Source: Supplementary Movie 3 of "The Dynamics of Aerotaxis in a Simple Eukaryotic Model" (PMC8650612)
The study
The authors place a small round spot of Dictyostelium discoideum cells in a well and cover it with glass coverslips. Confinement lowers oxygen beneath the glass and sets up an oxygen gradient, lowest at the centre of the spot. They film and measure how cells are arranged and move, comparing confined with unconfined spots, growing with starving cells, and wild type with mutants.

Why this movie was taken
Growing cells can divide, which could affect how the spot changes. Here wild-type AX2 cells were washed into buffer without nutrients, so they starve and cannot divide, and were apparently covered at once. About 50,000 cells were spotted in 10 µl. Single bright-field view, 5× objective, no fluorescent marker. The view shows part of the spot and its edge, with the cell-filled side on the left and open substrate on the right. The printed clock runs from 00:00 to 18:00 hours; 61 frames, about 18 min apart if evenly spaced. No scale bar.

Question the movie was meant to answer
How do the arrangement, shape and position of confined starving cells change over time, if at all?

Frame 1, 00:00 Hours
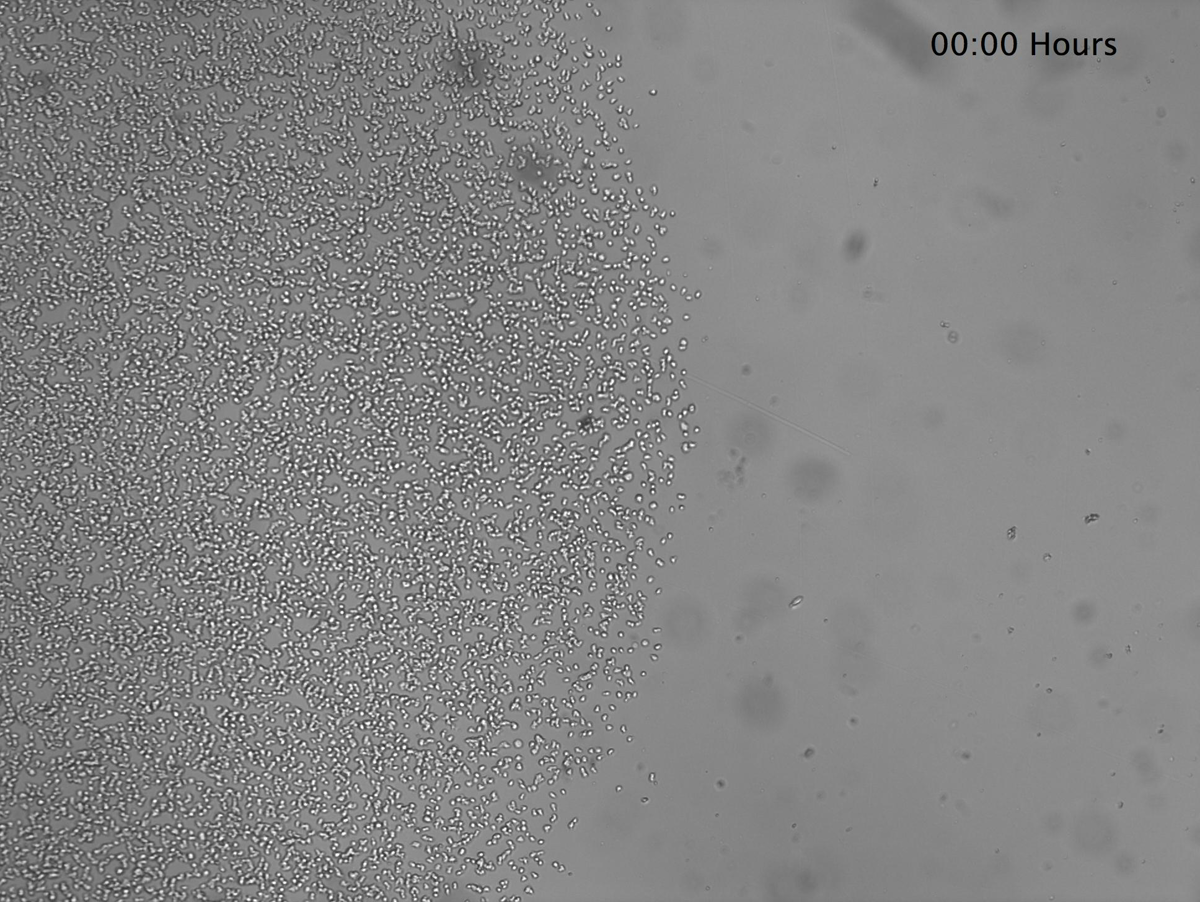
These Dictyostelium amoebae are solitary, crawling cells that push out actin-driven pseudopods and depend on mitochondrial respiration. Under glass, oxygen can resupply the spot only by diffusing in from the sides, so crowded respiring cells should drain it faster than it returns, leaving the centre poorest and the rim richest. In related work, confined growing cells move outward toward oxygen as a dense ring (PMC8378850). Washing AX2 into nutrient-free buffer removes division, so any rearrangement here must come from migration, adhesion or cell loss. Starvation also starts a second programme: in open culture, cells begin relaying cAMP pulses within several hours and chemotax into streams and mounds. The movie therefore tests whether oxygen-guided spreading works without growth, and how it fares alongside aggregation.

At time zero the cells have no large-scale order, but they are not rounded or evenly spread. Many are irregular or elongated and touch in short chains and small clumps with bare patches between them, as expected of attached cells that are probably already crawling; a single frame cannot show movement. They thin out gradually to a ragged margin, with no dense band, no streams and essentially no cells on the substrate beyond. Any oxygen gradient is probably only beginning to form; bright field cannot show it directly.

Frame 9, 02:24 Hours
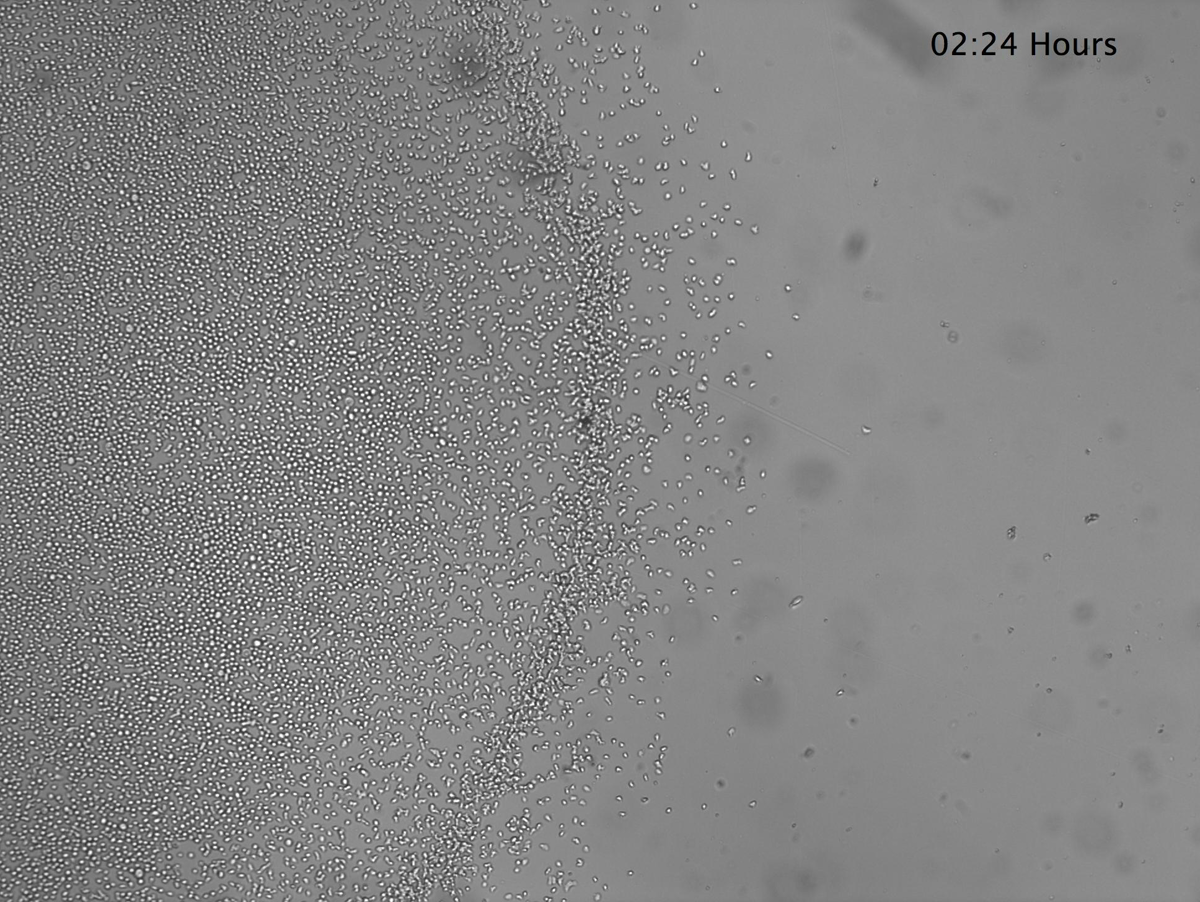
Two responses precede and build the ring. First, the inner cells shut down crawling: within about the first hour they break out of their small clumps, round up, space themselves evenly and then hold nearly the same positions from frame to frame. This quieting starts well inside the spot and reaches out to a fairly sharp limit by about 00:54. Oxygen falling too low to sustain crawling would explain it, though viability cannot be judged here.

Second, the still-motile outer cells sort into a dense band that runs parallel to the rim, so forming this ring does not require division. It starts as patches inside the original margin around 00:54, becomes continuous by about 01:30, and moves outward, leaving a thinned zone whose cells keep moving. Probably, cells in steep, low oxygen crawl toward the rim, while those in better-oxygenated surroundings lose that bias, so cells pile up where the two behaviours meet; oxygen measurements in related spots fit this (PMC8378850). The crowded band's own respiration would then keep the gradient steep.

Cells beyond the band disperse onto bare substrate only modestly. The timing is early for cAMP aggregation, and no streams or mounds appear; a secreted repellent remains possible.

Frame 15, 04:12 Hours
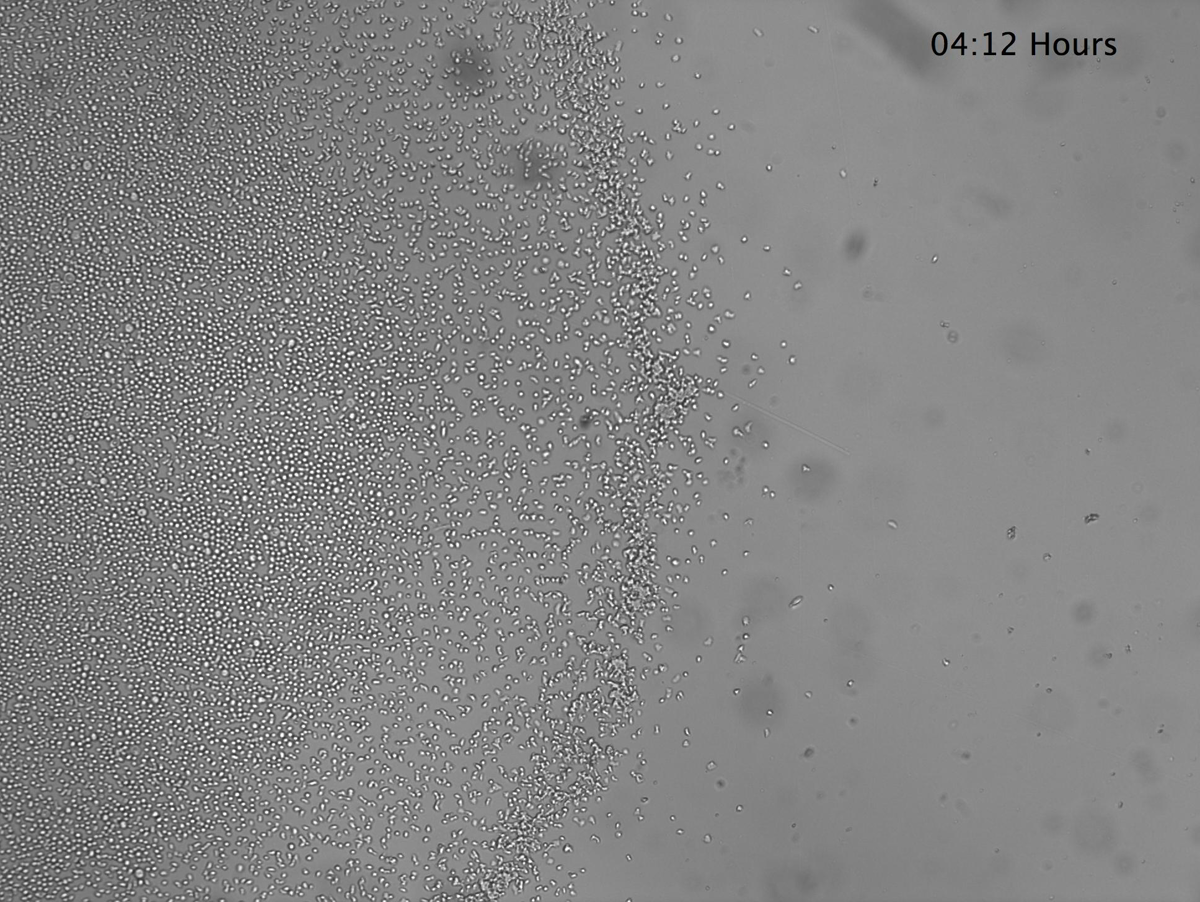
The starving band keeps advancing outward but its lower half is losing cohesion: there it becomes looser and uneven, and by 04:12 a gap opens in it, while the middle stretch stays compact. The zone behind it widens at both sides. The band moves out, and the rounded core retreats inward by roughly five cell spacings, about half the band's advance, as cells at its edge leave and the region thins. Those cells probably join the sparse zone rather than reach the band, so the band gains little from the core, and stragglers left behind are not replaced by division as they could be in a growing population.

The band travels somewhat more slowly than before 02:24, now four to five cell spacings per hour and roughly steady. The scattered cells ahead gain little ground, so the band closes on them. The bulge at mid-height forms this way: a small cluster gathers just ahead from about 02:42 and the band catches up and merges with it by 03:18. This fits the idea that better-oxygenated outer cells lack a strong outward bias.

The clumpiness could instead reflect rising starvation-induced adhesion or early cAMP signalling, but no head-to-tail streams or mounds are visible, so aggregation is not yet established.

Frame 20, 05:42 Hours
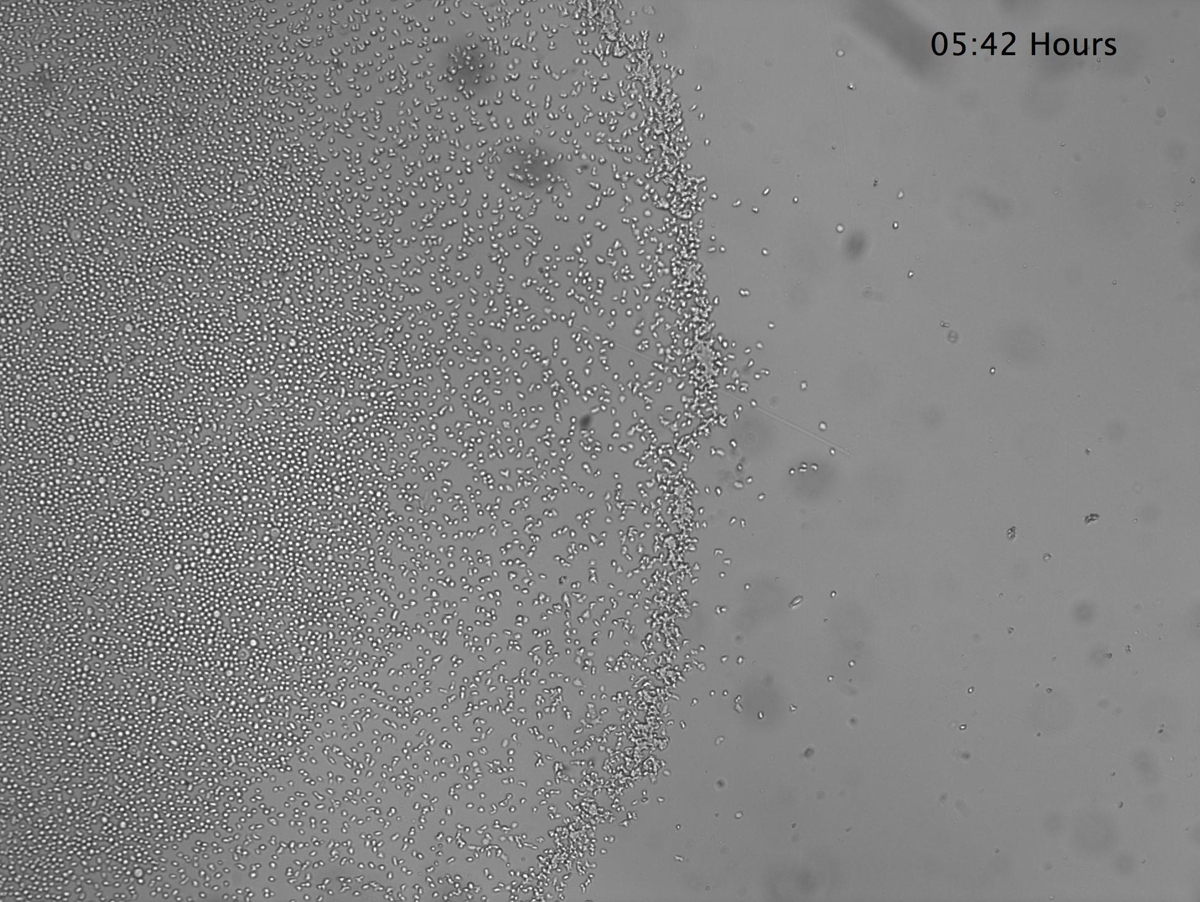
The band restores its cohesion while it keeps advancing. By 05:42 it is tighter and continuous again, and the gap in its lower half has closed, so the loosening at 04:12 was temporary. In places its cells now press together until single outlines are hard to see. The shape also evens out: the mid-height bulge juts out until about 05:24, then flattens as neighbouring stretches draw nearly level.

This self-straightening fits oxygen guidance. Cells that get ahead probably reach better oxygen and lose their outward bias, while laggards in poorer oxygen keep crawling out. The band also overtakes scattered cells ahead, which may replace some of those it leaves behind. Its speed has not dropped, still four to five cell spacings per hour. In another starving spot assay, the ring slowed, stopped and dispersed within a few hours, apparently for want of division (PMC8378850), so that limit has not been reached here.

The zone behind grows wider and sparser. Its cells keep changing places, yet most are now short ovals or rounded, with fewer elongated than at the start. The core's edge recedes a little further while its cells hold position. Rising starvation-induced adhesion could help tighten the band, but nearly six hours in, no streams or mounds are visible.

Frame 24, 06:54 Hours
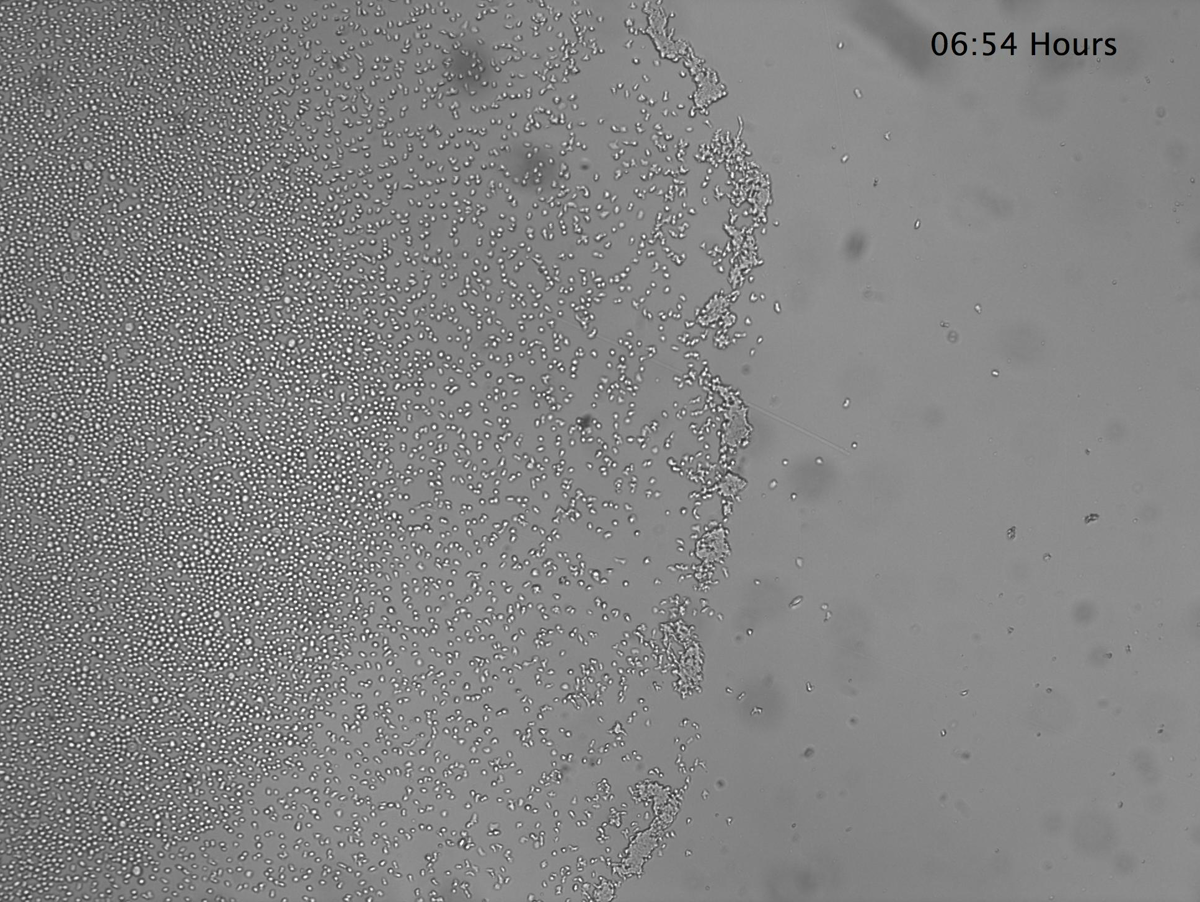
The band is changing from a crowd of individually crawling cells into cohesive groups. It first compacts into a narrow, nearly continuous strand by 06:18. Breaks open in its lower part by 06:36, and by 06:54 it has split into a row of dense clumps, where neighbours press together so closely that single outlines are hard to follow. The tightening at 05:42 now looks less like lasting recovery than the start of this clumping.

Starving Dictyostelium are known to make stronger cell-cell adhesion proteins at about this stage, driven partly by cAMP pulses. Cells are therefore probably pulling toward neighbours along the band, opening gaps faster than stragglers can fill them. Short chains and small clusters behind the clumps fit early aggregation, but long streams and mounds are absent, and neither cAMP nor adhesion is measured here.

Outward guidance persists: the fragments still advance, most clearly in the upper stretch, while the rounded core hardly moves. Aggregation seems to be overlaying oxygen-guided spreading, not yet replacing it.

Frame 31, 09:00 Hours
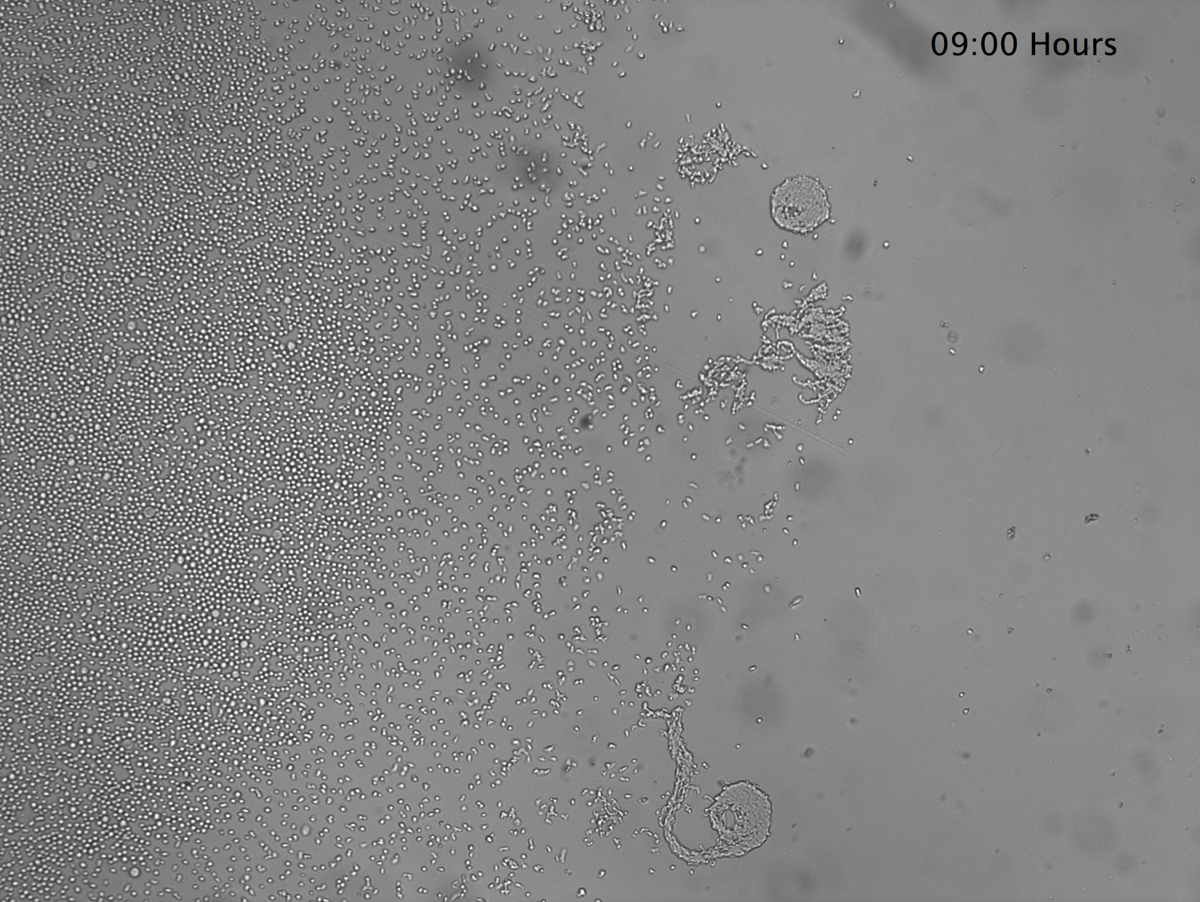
Aggregation has now taken over the band: its clumps condense into mounds and streams, and the continuous front is gone. An upper clump compacts by 07:12, draws in a trailing tail, and is a smooth round disc by 08:24. A lower mound, visible by 07:30, acquires a stream from neighbouring band remnants, which curls around it by 09:00. This fits cAMP relay, with head-to-tail chemotaxis and stronger adhesion. The discs' hollow-looking centres and the curling stream suggest rotation, known in Dictyostelium mounds, but outward mound drift could also bend the stream.

Cohesion is reversible, though. The middle strand bows outward into a crescent by 08:24, folds, then frays into a fan of separate elongated cells by 09:00, while a small upper clump also loosens. Perhaps cAMP signals compete or oxygen still pulls cells outward.

The aggregates drift outward, leaving a nearly empty gap behind them. Cells at the edge of the sparse zone gather into small clusters, while the rounded core stays put, apparently not recruited.

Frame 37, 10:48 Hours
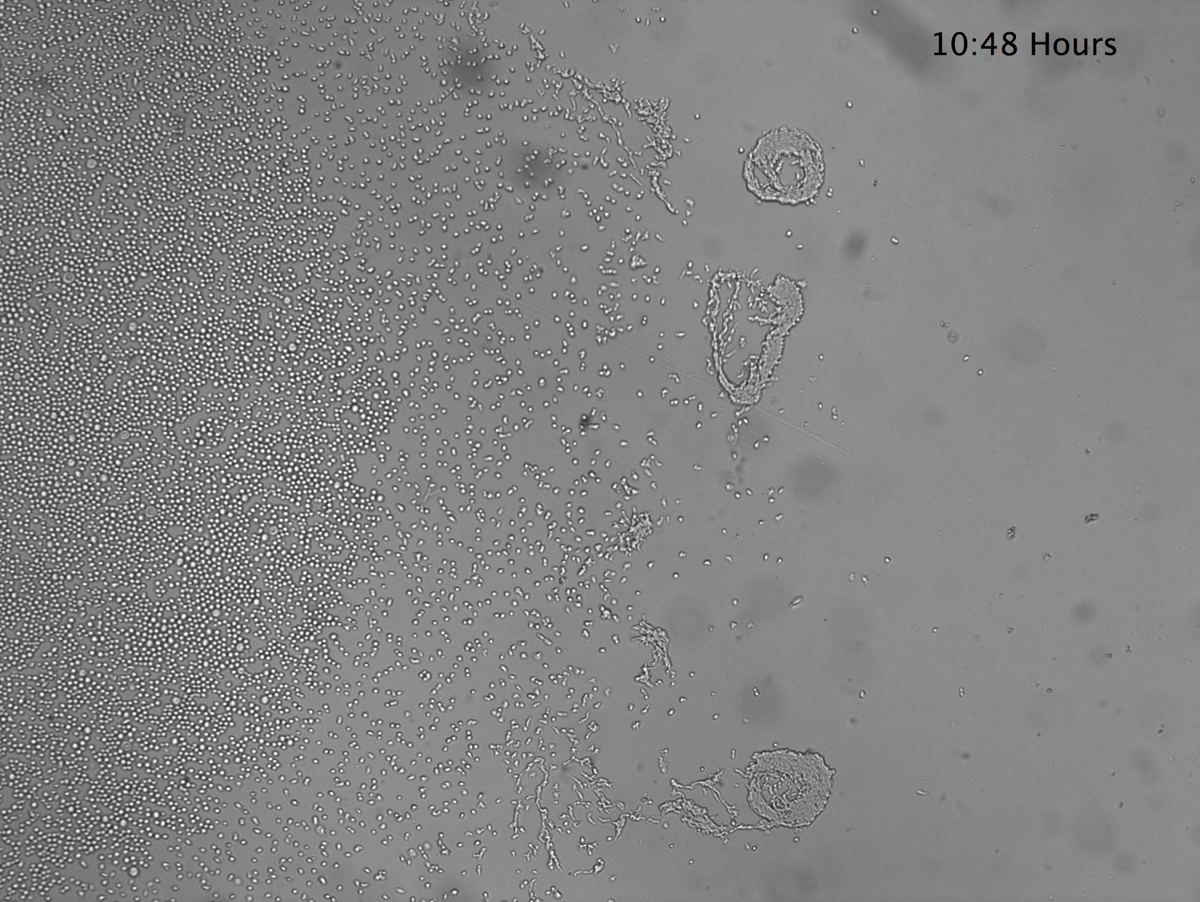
Aggregation now dominates, and recruitment reaches back into the sparse zone. The upper mound links to the loose clump behind it by 09:18, absorbs it by 09:36 and, after a tail wraps its rim at 09:54, becomes a larger, hollow-centred ring. The clump I saw loosening was therefore on its way to joining a neighbour. The wrapped tail strengthens the case for rotation, although frames 18 minutes apart cannot track it.

The middle group gathers into a strand by 09:36, sheds and regains branches, and closes into a loop by 10:48. The lower mound's stream repeatedly closes and reopens, then feeds a bigger mound with branching streams behind it. Such remodelling probably reflects shifting cAMP wave sources plus cell-cell adhesion.

Net outward progress is now uneven: the lower mound advances, but the upper one edges back and the middle group retreats toward the sparse zone. Attraction between cells may thus outweigh the outward bias, or better oxygen may have weakened it. The rounded core still sends out no streams, perhaps because low oxygen blocks motility or development.

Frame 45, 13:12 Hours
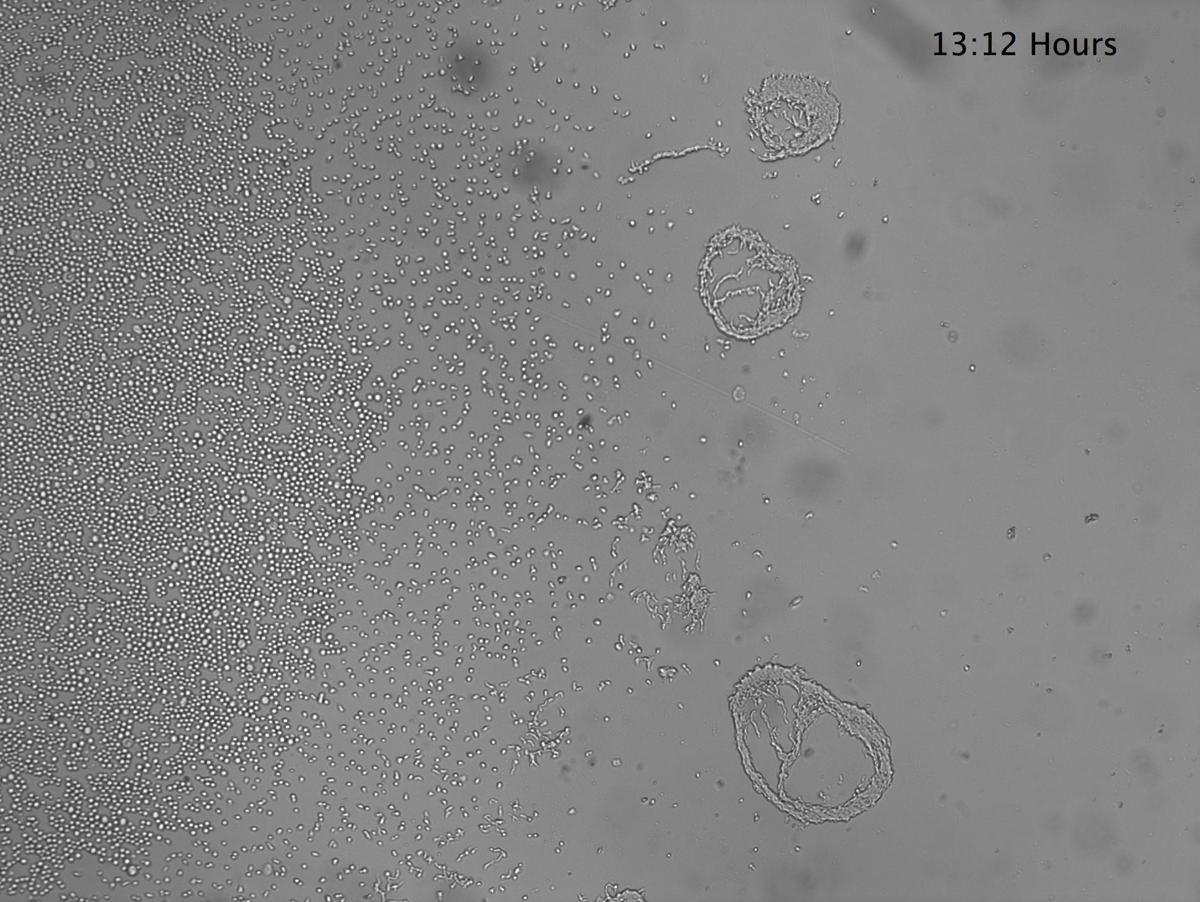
The aggregates are not tightening into solid mounds; they open into rings that keep breaking and resealing. The lower one hollows out by 11:42 with its trailing stream still attached, stretches and pushes out a lobe by 12:00, breaks into an open crescent by 12:18 and is closed again by 12:36, with the stream nearly all drawn in. It ends as a broad ring with a strand of cells across its lumen. The middle loop rounds into a similar ring, and the upper disc opens and re-forms repeatedly. Under the low ceiling, cells probably cannot pile up and may instead circulate as flat vortices, following neighbours through adhesion and cAMP, though rotation is not resolved here; the lower ring's growth likely reflects both recruitment and spreading.

Outward travel has largely stalled: the upper two groups shift mainly along the rim, and the lower ring's outer edge advances largely because the ring enlarges. Oxygen is perhaps adequate here.

Recruitment from the sparse zone continues. A short chain of cells points to the middle ring at 11:42, and a stream approaches the upper one by 13:12. Other clusters there string together, ball up and fragment without forming lasting mounds, perhaps because cells are too few. The rounded core remains unrecruited, and no tips or slugs are visible.

